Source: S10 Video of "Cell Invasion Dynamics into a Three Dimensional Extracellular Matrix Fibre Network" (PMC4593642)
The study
The authors build a computational model of a cell and its filopodia entering a 3D fibre network, and compare it with live imaging of human umbilical vein endothelial cells (HUVECs) in collagen I gels polymerised at pH 9, 7 or 5. Polymerisation pH changes fibre diameter, pore size and stiffness; the pH 5 gel is paired with the model of largest pores (1.5 µm) and thickest fibres (41 nm).

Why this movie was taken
It is the pH 5 example of the experiments. HUVECs express cytosolic GFP (green); collagen fibres (white/grey) are seen by confocal reflectance. Cells entered the gel of a microfluidic device in medium with VEGF and S1P. It is a 3D confocal view, 60x; scale bar 30 µm. The small box at upper right is a software overview and the colour bar at lower right marks time. The caption states 5 min intervals over 60 min, but the file has only 6 frames and the printed clock reads about 18.6 min in the last usable one.

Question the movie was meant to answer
How do the cell, its projections and the surrounding collagen fibres behave over time in this gel?

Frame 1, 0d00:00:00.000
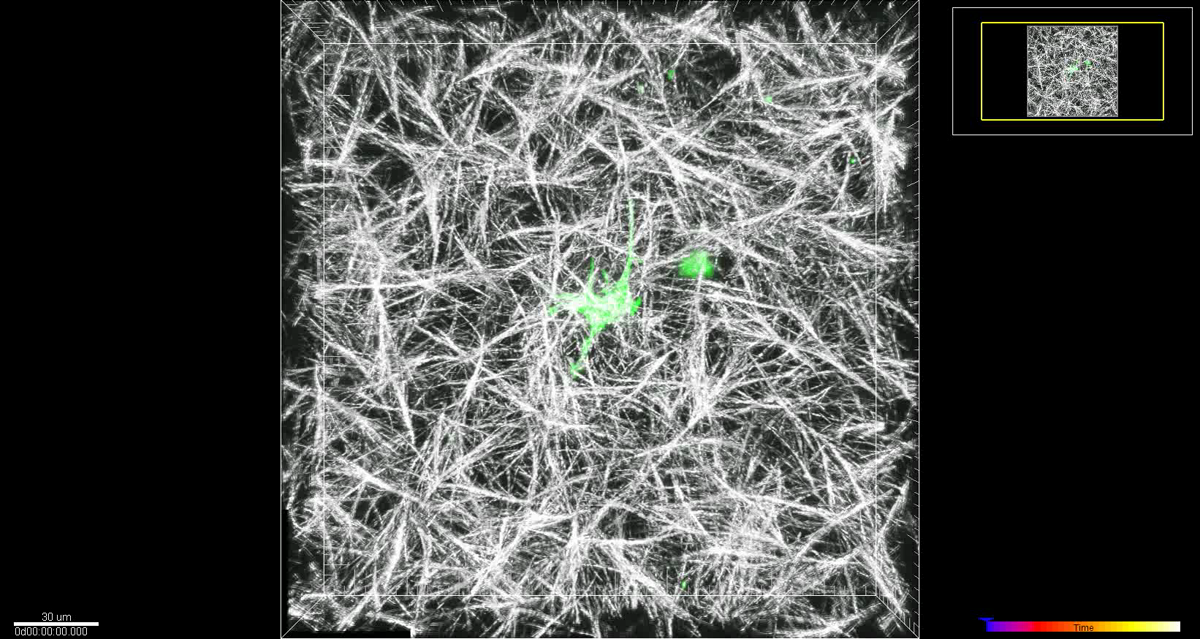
A HUVEC inside a collagen I gel is probing its surroundings with several projections, as an invading endothelial cell does after leaving a monolayer. Cytosolic GFP fills a compact, angular body. From it extend one long, thin process of about 30 µm, a thicker one on roughly the opposite side that ends in a small swelling, two short spikes on the upper edge and further short projections. The cell is therefore multipolar, with no clear front yet.

From other work, VEGF activates Rac1 and then Cdc42 to form endothelial filopodia (PMC4507007), and S1P brings the collagenase MT1-MMP to the HUVEC surface (PMC3338915). Integrins such as α2β1 grip collagen, and myosin II pulls on it. The cell advances if an adhesion holds, while the fibres are drawn in if they yield.

The pH 5 gel offers thick fibres, seen here as long bundles crossing at many angles with open gaps between them. These could serve as tracks and anchors, but sparse ones. Collagen just around the cell is hardly denser than elsewhere, so there is no sign yet that the cell has gathered a dense cuff of fibres.

A nearby rounded GFP-positive body, beside a fibre-poor gap, is probably a second cell or part of one at another depth. The test is which projections persist, and whether fibres move with them.

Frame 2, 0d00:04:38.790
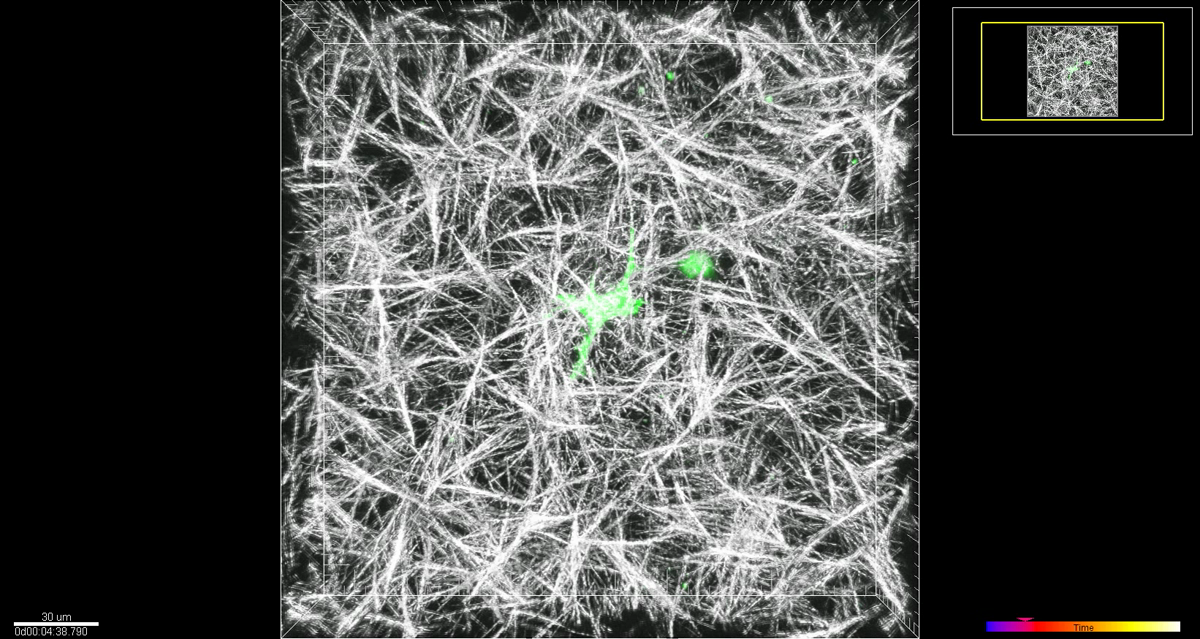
The cell is pruning projections on one side and filling out another, while its body stays in place. The long thin process has shortened from about 30 to 20 µm, an average of roughly 2.1 µm/min. Of the two short spikes beside it, the nearer has gone and the other has lost about 6 µm. Their tip adhesions probably failed to hold, so actin disassembly and rearward pulling drew them back. Very thin tips too dim to detect could exaggerate the loss.

The opposite process keeps its tip at nearly the same point but is now thicker along its length. Cytoplasm has probably flowed into the narrow neck behind the earlier swelling, as expected if that tip is anchored. On a third side, short projections have rearranged and a faint thin one reaches slightly farther.

The main collagen bundles keep their arrangement apart from a small shared drift, and fibres near the cell move within about half a micrometre of the rest. Any pull from the retracting process was therefore too weak, or too local, to visibly reel in fibres. The neighbouring body remains rounded and without projections.

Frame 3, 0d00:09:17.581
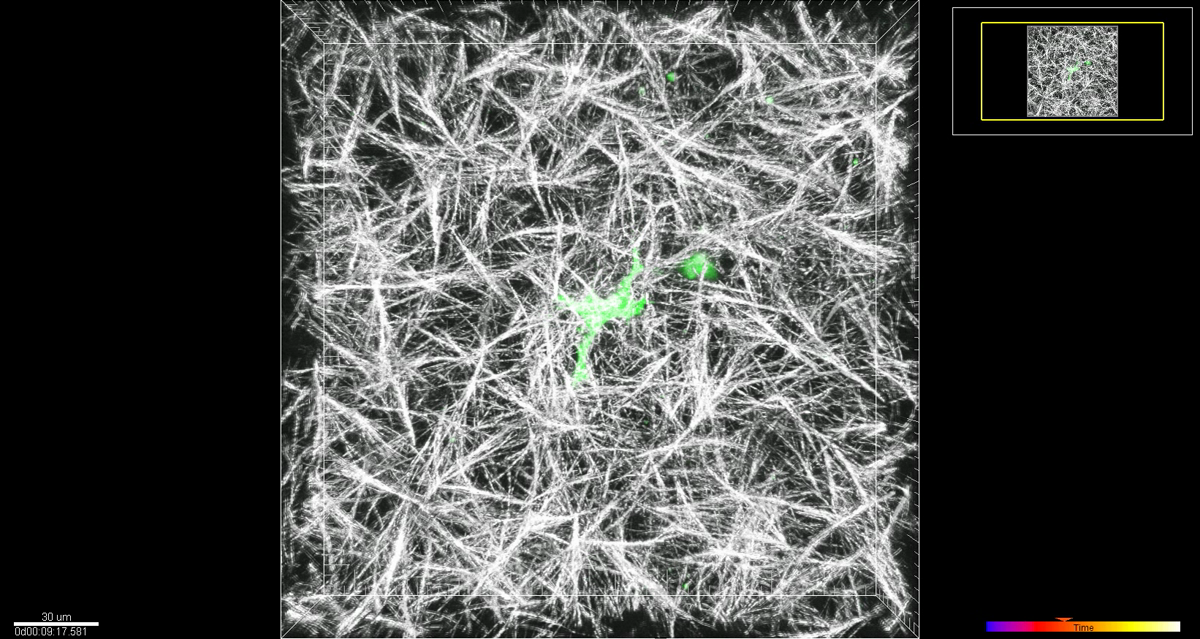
The cell keeps retracting the same process and has cleared its upper edge of spikes, though its body has not advanced. The long process has lost roughly another 7 µm, at about 1.6 µm/min, slower than before. What remains is a shorter, broader stalk of about 13 µm, so its cytoplasm has probably been drawn into the base as the thin tip collapsed. This continued loss makes true retraction more likely than a tip merely too dim to detect.

The opposite process persists and its tip now reaches 2–3 µm farther, ending in a wider patch, as if its adhesions hold and a little actin-driven extension continues. The remaining spike on the upper body edge has gone, and the faint thin projection on the far side has drawn back by about 4 µm. The blunt projection facing the neighbour holds its place, so the cell loses its finest projections first but stays multipolar.

The main collagen bundles still hold their positions, so the network has not visibly been pulled in. The neighbouring GFP-positive body is still bright and rounded; the notches in its outline lie where collagen fibres cross in front of it, so they are not evidence of surface activity.

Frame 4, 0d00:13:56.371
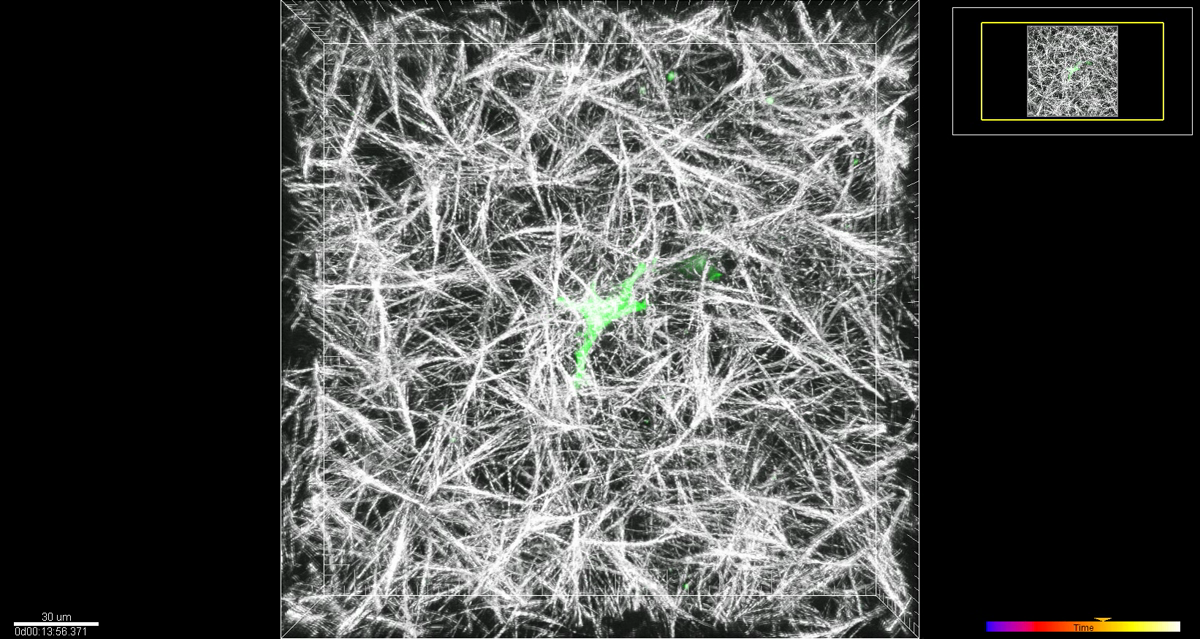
The cell is still withdrawing the same process while keeping its other footholds. The process's solid tip has drawn back another 5–6 µm (about 1.2 µm/min) and swung slightly toward the neighbouring body, turning a bent stalk into a straight one. Straightening suggests myosin tension against a remaining attachment, and the faint GFP just past the tip could be a thin strand still holding there. The opposite tip has not moved, so its adhesions probably persist, but its extension has not continued. The blunt projection has thinned in place and the far-side spike remains. A short spike, about 3–4 µm long, has formed on the upper body edge at the site of the lost one and beside the same short collagen fibre, which may guide it. The cell is still multipolar and has not advanced.

The neighbouring body has lost about half its GFP signal and become angular. Because the main cell stays bright, bleaching is unlikely; it has probably flattened or shifted in depth.

The main collagen bundles remain in place, and fibres near the cell stray by only about 0.4 µm from the rest of the network, so any pulling is still weak or local.

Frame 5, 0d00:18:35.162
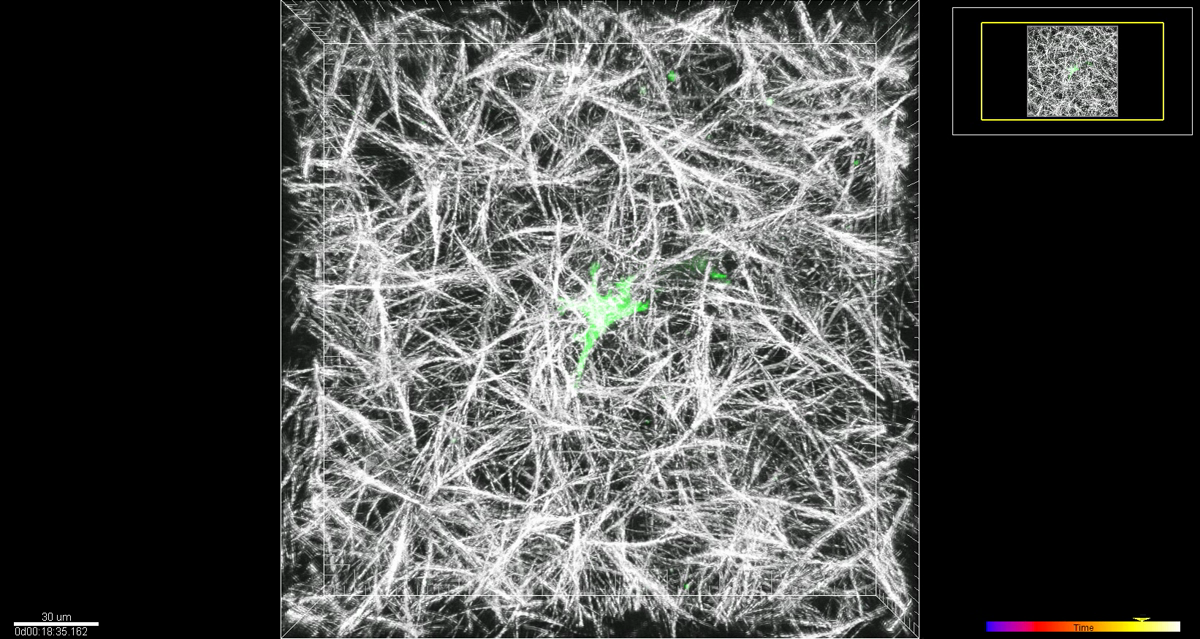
The cell is now investing in a new direction while it finishes withdrawing the old one. The short spike on its upper edge has grown about 6–7 µm (roughly 1.5 µm/min) along the short fibre beside it, into a process about 10 µm long with a slightly swollen tip. Actin assembly is probably driving this growth, perhaps with material freed by the withdrawal. The retracting process has lost another 5–6 µm, at a similar rate to before, leaving a broad stub. The faint GFP just beyond its old tip is gone, which fits release of the possible strand, though not proof that it was attached.

Collagen now shifts locally. The fibres between the cell and the neighbouring body have moved about 1 µm away from the cell relative to the rest of the network. They may be recoiling as the cell lets go, or the neighbour may be pulling them; the frames cannot separate these. The main bundles farther away remain in place.

The opposite process keeps its tip in place but changes from beaded and bent to straight and tapered, and fibres at its tip edge roughly half a micrometre toward the body. Both suggest tension on a lasting adhesion, though so small a fibre shift is near the limit of what can be seen. The blunt projection also holds, and the cell has still not advanced.

The neighbouring body has dimmed slightly further and is drawn out into a thin bright sliver toward the fibre-poor gap; thinning or movement in depth could explain this.

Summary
An endothelial cell invading collagen tests the network with projections, keeping some and withdrawing others; known machinery is actin assembly for extension, integrins for grip and myosin II for pulling. Here cytosolic GFP shows only the resulting shapes, so those roles are inferred.

At 0 min the HUVEC is multipolar, with one process about 30 µm long. It withdraws this process throughout: to about 20 µm by 4.6 min and about 13 µm by 9.3 min, then to a broad stub by 18.6 min, at rates falling from about 2.1 to near 1.1 µm/min. The opposite process keeps its tip within a few µm, thickens by 4.6 min, and is straight and tapered by 18.6 min, probably under tension on lasting adhesions. Of two short spikes on the upper body edge, one is lost by 4.6 min and the other by 9.3 min. A spike is visible again at the second site at 13.9 min and is about 10 µm long at 18.6 min. The body does not advance. The main collagen bundles stay in place, but from 13.9 to 18.6 min fibres between the cell and its neighbour move about 1 µm away from the cell.

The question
The movie answers partly. The projections are dynamic on a scale of minutes: one retracts in every interval (0 to 18.6 min), one persists, and one regrows (9.3 to 18.6 min). The cell body stays put, so remodelling of projections does not become invasion within this window. The collagen responds little: beyond a small shared drift and a slight overall widening of the field, fibres near the cell stay within about 0.6 µm of the network's motion in each interval up to 13.9 min. The local 1 µm shift after that is the clearest fibre movement, and it points away from the cell, as release of tension or a pull by the neighbour would. A smaller drift of fibres at the anchored tip toward the body is only suggestive. Pulling that relaxed between frames would be missed at 4.6 min intervals, and movement in depth is poorly seen in a projected 3D view. One main cell, under 19 minutes of the stated 60, cannot show what pH 5 collagen itself causes.

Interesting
1. The upper-edge spike is lost and then regrows at the same site to within about 1 µm, beside the same short collagen fibre. The fibre may guide repeated probing, as bundled fibrils guide fibroblast protrusions (PMC4643399), or the cell may keep a local polarity or adhesion mark. Confidence is high for the site and low for the cause. Imaging F-actin, paxillin and collagen every 10–20 s would test it.

2. Withdrawal slows while the process broadens, and a new projection grows late in it. Projections may compete for actin, membrane or tension; in neutrophils, membrane tension from one front suppresses others (PMC4900667). The timing is clear, but the link is a guess from one event. Laser-cutting one process and measuring growth elsewhere, with and without myosin inhibition, would test it.

3. The neighbouring GFP-positive body goes from rounded to angular and loses about half its signal between 9.3 and 13.9 min, while the main cell stays bright. By 18.6 min it is drawn into a sliver, as the fibres on the near side shift toward it. It may be spreading and pulling on them, leaving the imaged depth, or losing GFP through membrane damage. The dimming is sure and its cause uncertain. Deeper z-stacks with a membrane marker, a viability dye and embedded beads would separate these.

